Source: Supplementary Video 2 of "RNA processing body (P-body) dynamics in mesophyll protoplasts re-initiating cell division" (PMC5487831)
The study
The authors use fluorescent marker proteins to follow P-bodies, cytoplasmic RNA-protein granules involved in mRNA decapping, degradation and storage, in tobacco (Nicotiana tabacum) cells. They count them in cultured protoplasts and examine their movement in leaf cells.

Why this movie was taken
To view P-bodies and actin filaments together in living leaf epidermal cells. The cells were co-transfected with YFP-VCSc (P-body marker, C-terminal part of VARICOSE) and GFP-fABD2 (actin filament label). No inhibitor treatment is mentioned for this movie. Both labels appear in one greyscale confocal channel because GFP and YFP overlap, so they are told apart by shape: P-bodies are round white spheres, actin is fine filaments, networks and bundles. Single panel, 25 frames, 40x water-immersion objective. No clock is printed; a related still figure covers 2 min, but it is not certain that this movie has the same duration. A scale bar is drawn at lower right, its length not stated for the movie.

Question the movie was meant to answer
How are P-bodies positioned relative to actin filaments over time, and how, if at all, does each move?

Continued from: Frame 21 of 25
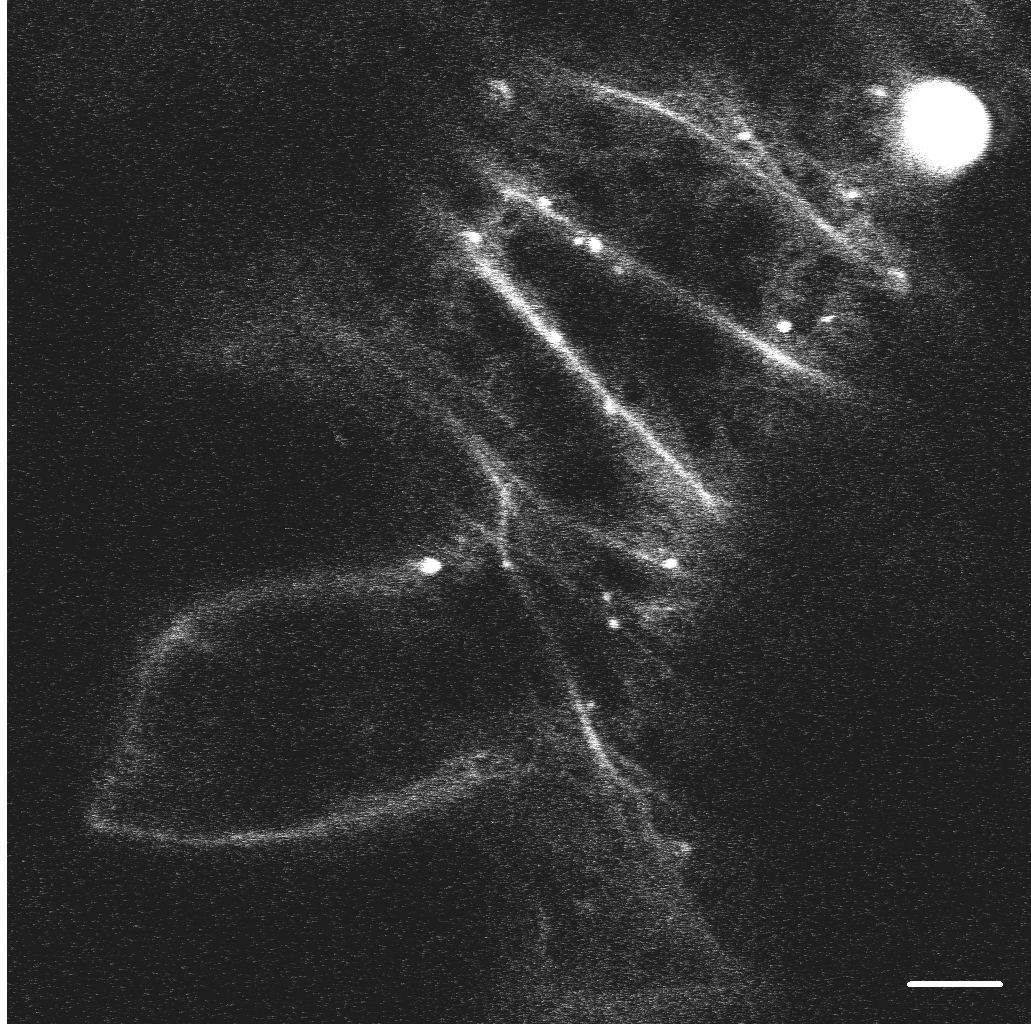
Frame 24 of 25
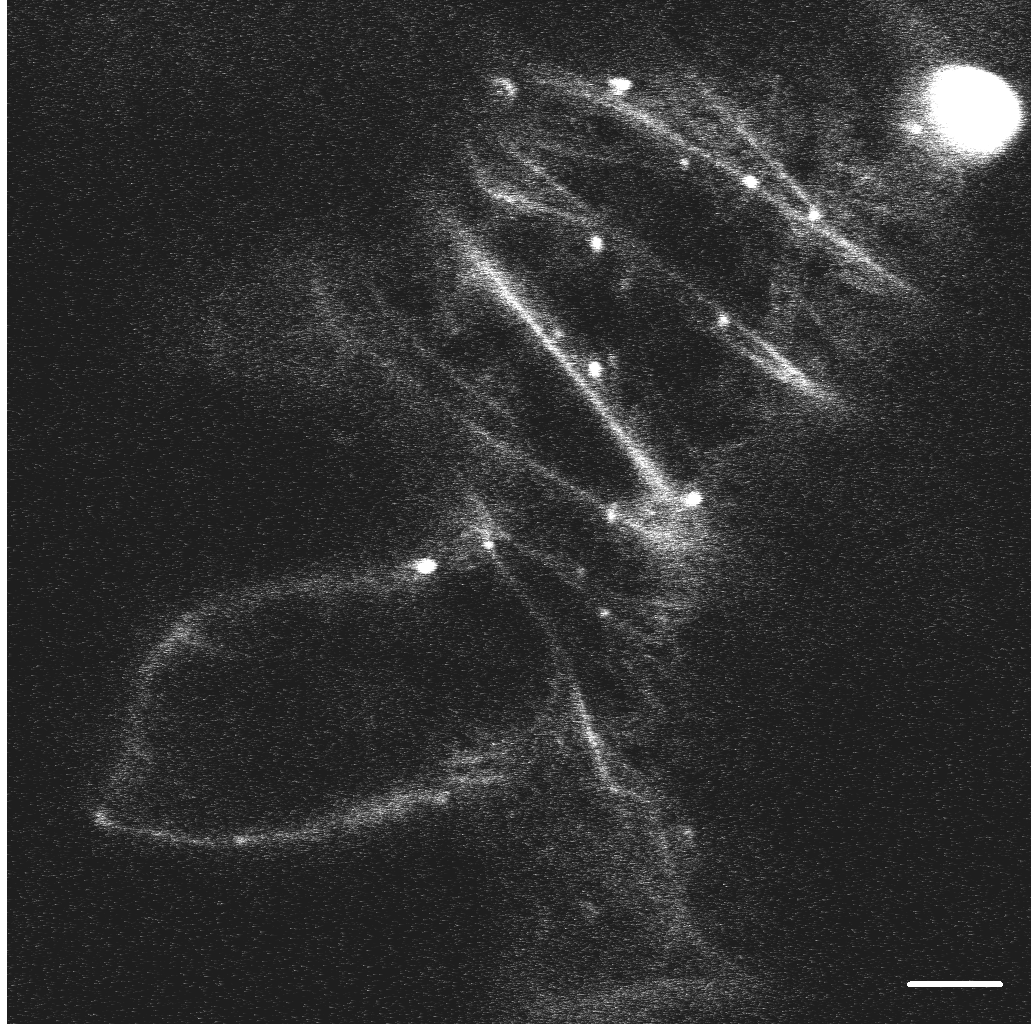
Myosin-driven transport probably continues in bursts here, while the actin tracks change partners. A P-body on the side filament beside the curved bundle holds still through frame 23. By frame 24 one sits where that filament joins the bundle, most likely the same granule after a sudden run, supporting the idea that branches feed main tracks. On the lower parallel bundle, a P-body lingers at frame 22, then probably runs most of the way to the bundle's end by frame 23; another was already at that end, so which one sits there at frame 24 is uncertain.

On the upper parallel bundle, the stalled P-body stays put as actin around it fades. Another appears beyond it at frame 23 and advances, which weakens the earlier suggestion of a local obstacle and favours intermittent motor engagement or local tethering.

The kink ends with the longest bundle parting in two. Its upper arm now runs smoothly into the side branch toward the lower parallel bundle's end, consistent with unzipping and rebundling, while its lower arm is left faint and sharply bent near its foot, with a small P-body at its free upper end. The upper bundle's ends splay again, so their tightening did not last. The P-body on the vacuole-like rim barely moves.

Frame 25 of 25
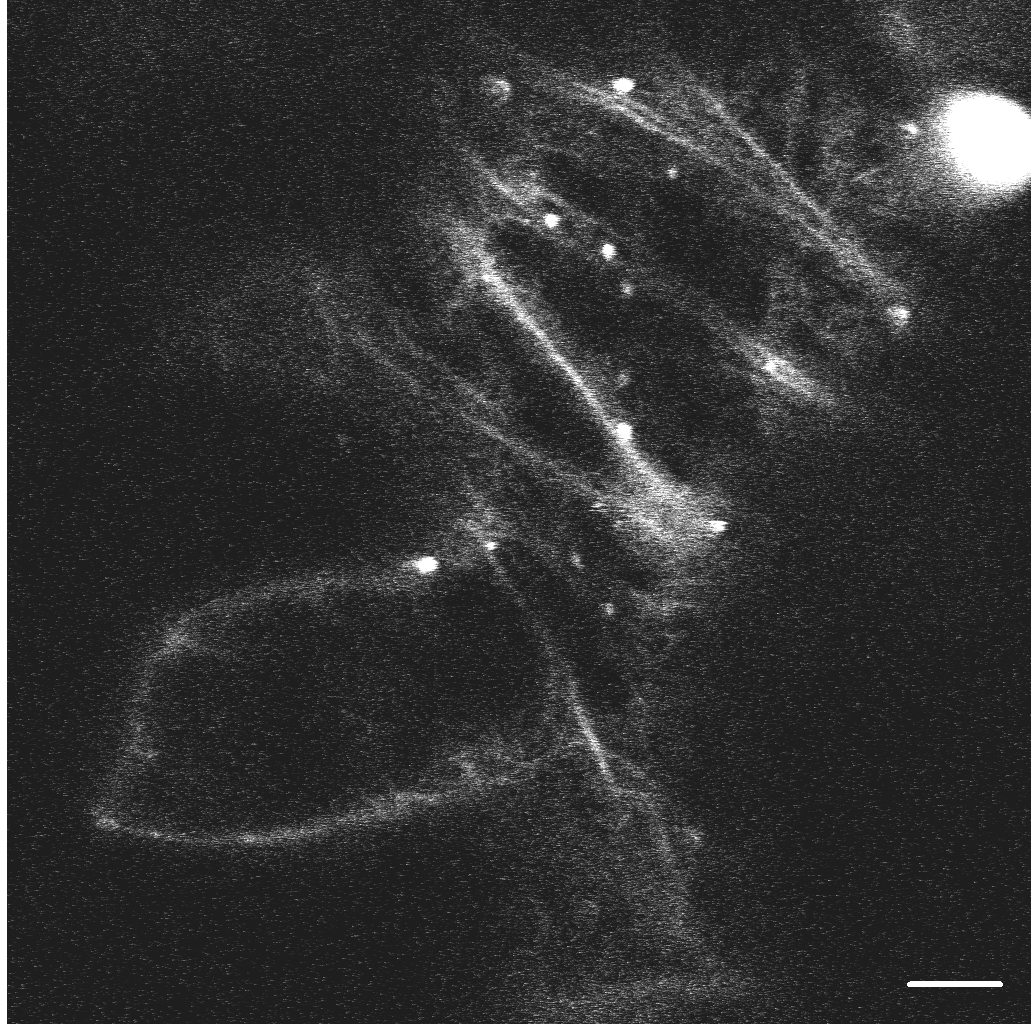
P-bodies in this cell remain sorted by local transport rather than moving as one population. On the curved bundle, both P-bodies near the side-filament junction leave their places, and one now sits at the bundle's far end, though which one is uncertain. On the upper parallel bundle, the leading P-body most likely advances into the bright stretch, while the stalled one only creeps and another appears behind it. A P-body beside the lower parallel bundle probably moves down onto it, and the one at that bundle's end edges beyond it. The oversized body shifts while a P-body next to it stays nearly still, as does the one on the vacuole-like rim.

The junction between the curved bundle and its side filament slides toward the far end, leaving two separate strands, consistent with partial unzipping. Across the movie, fast runs follow a continually remodelled actin array, fitting myosin-driven transport or streaming, but contact with actin alone does not ensure movement.

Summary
Actin bundles in this leaf epidermal cell act as changing tracks for P-bodies, probably through myosin XI motors, which either carry the granules or drive the stream around them. In Arabidopsis, myosin XI tails bind the P-body protein DCP1, and P-bodies lose their medium and fast movements without myosin XI-K (PMC8153422). No clock is shown, so times are frame numbers. At frame 1, P-bodies dot long bundles, though some have no visible actin beneath them. By frame 7, one has travelled up the longest bundle while others only creep. Between frames 7 and 10, probable single-interval runs end where bundles meet or bend. From frames 12 to 15, an oversized body passes along the parallel bundles with small P-bodies moving the same way; a second, larger one enters from the margin at frames 16 to 17. By frame 18, granules at rest have probably started running, and by frame 21 neighbours on the curved bundle have separated. The actin also remodels: bundles converge by frame 7 and part by frame 10, the lower parallel bundle brightens while the longest one fades, kinks at frame 21 and parts in two by frame 24, and the curved bundle partly unzips by frame 25.

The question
The movie answers this partly. P-bodies often lie on or beside actin (frames 1, 7, 16, 21 and 25), and the clearest runs follow filaments: up the longest bundle (frames 1–7) and along the curved bundle (frames 8–11 and 18–21). Movement is stop-and-go, and some P-bodies stay nearly still on actin (upper parallel bundle, frames 19–25). The clearest runs on each main bundle keep one direction, as expected if its filaments share a polarity, though the movie does not report polarity. Actin moves differently: bundles shift sideways, kink, split and regroup, so P-bodies travel relative to their tracks. The shared channel, single focal plane and wide frame spacing make some identities uncertain. Without actin or myosin inhibition, the movie cannot show that actin is required, nor separate motor attachment from streaming.

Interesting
The large P-body on the vacuole-like rim creeps throughout while smaller ones run. It could be tethered, too large to move easily, or in slow cytoplasm, possibly of a neighbouring cell. I am confident of the slowness, not the cause. Tracking many P-bodies by size, with a separate organelle marker reporting local flow, would test this.

The longest bundle appears to exchange partners: after kinking at frame 21, its upper arm joins the side branch by frame 24 and its lower arm is left faint and bent. This could redirect cargo by zippering and unzipping. I am moderately sure, since focus shifts could mimic it. Fast z-stacks with separable actin and P-body labels, with and without myosin inhibition, would test it.

The first oversized body follows the same path as small P-bodies (frames 12–15), suggesting shared streaming; in Nicotiana benthamiana, an inert flow tracer and several organelles share a speed profile (PMC4591342). I am fairly sure of the path, and that the body present from frame 17 is a different one, about twice as wide. Similar bodies move in the companion movie with YFP-VCSc alone, favouring marker-rich bodies. Chlorophyll autofluorescence would test for a chloroplast, and spectral imaging for a marker aggregate.

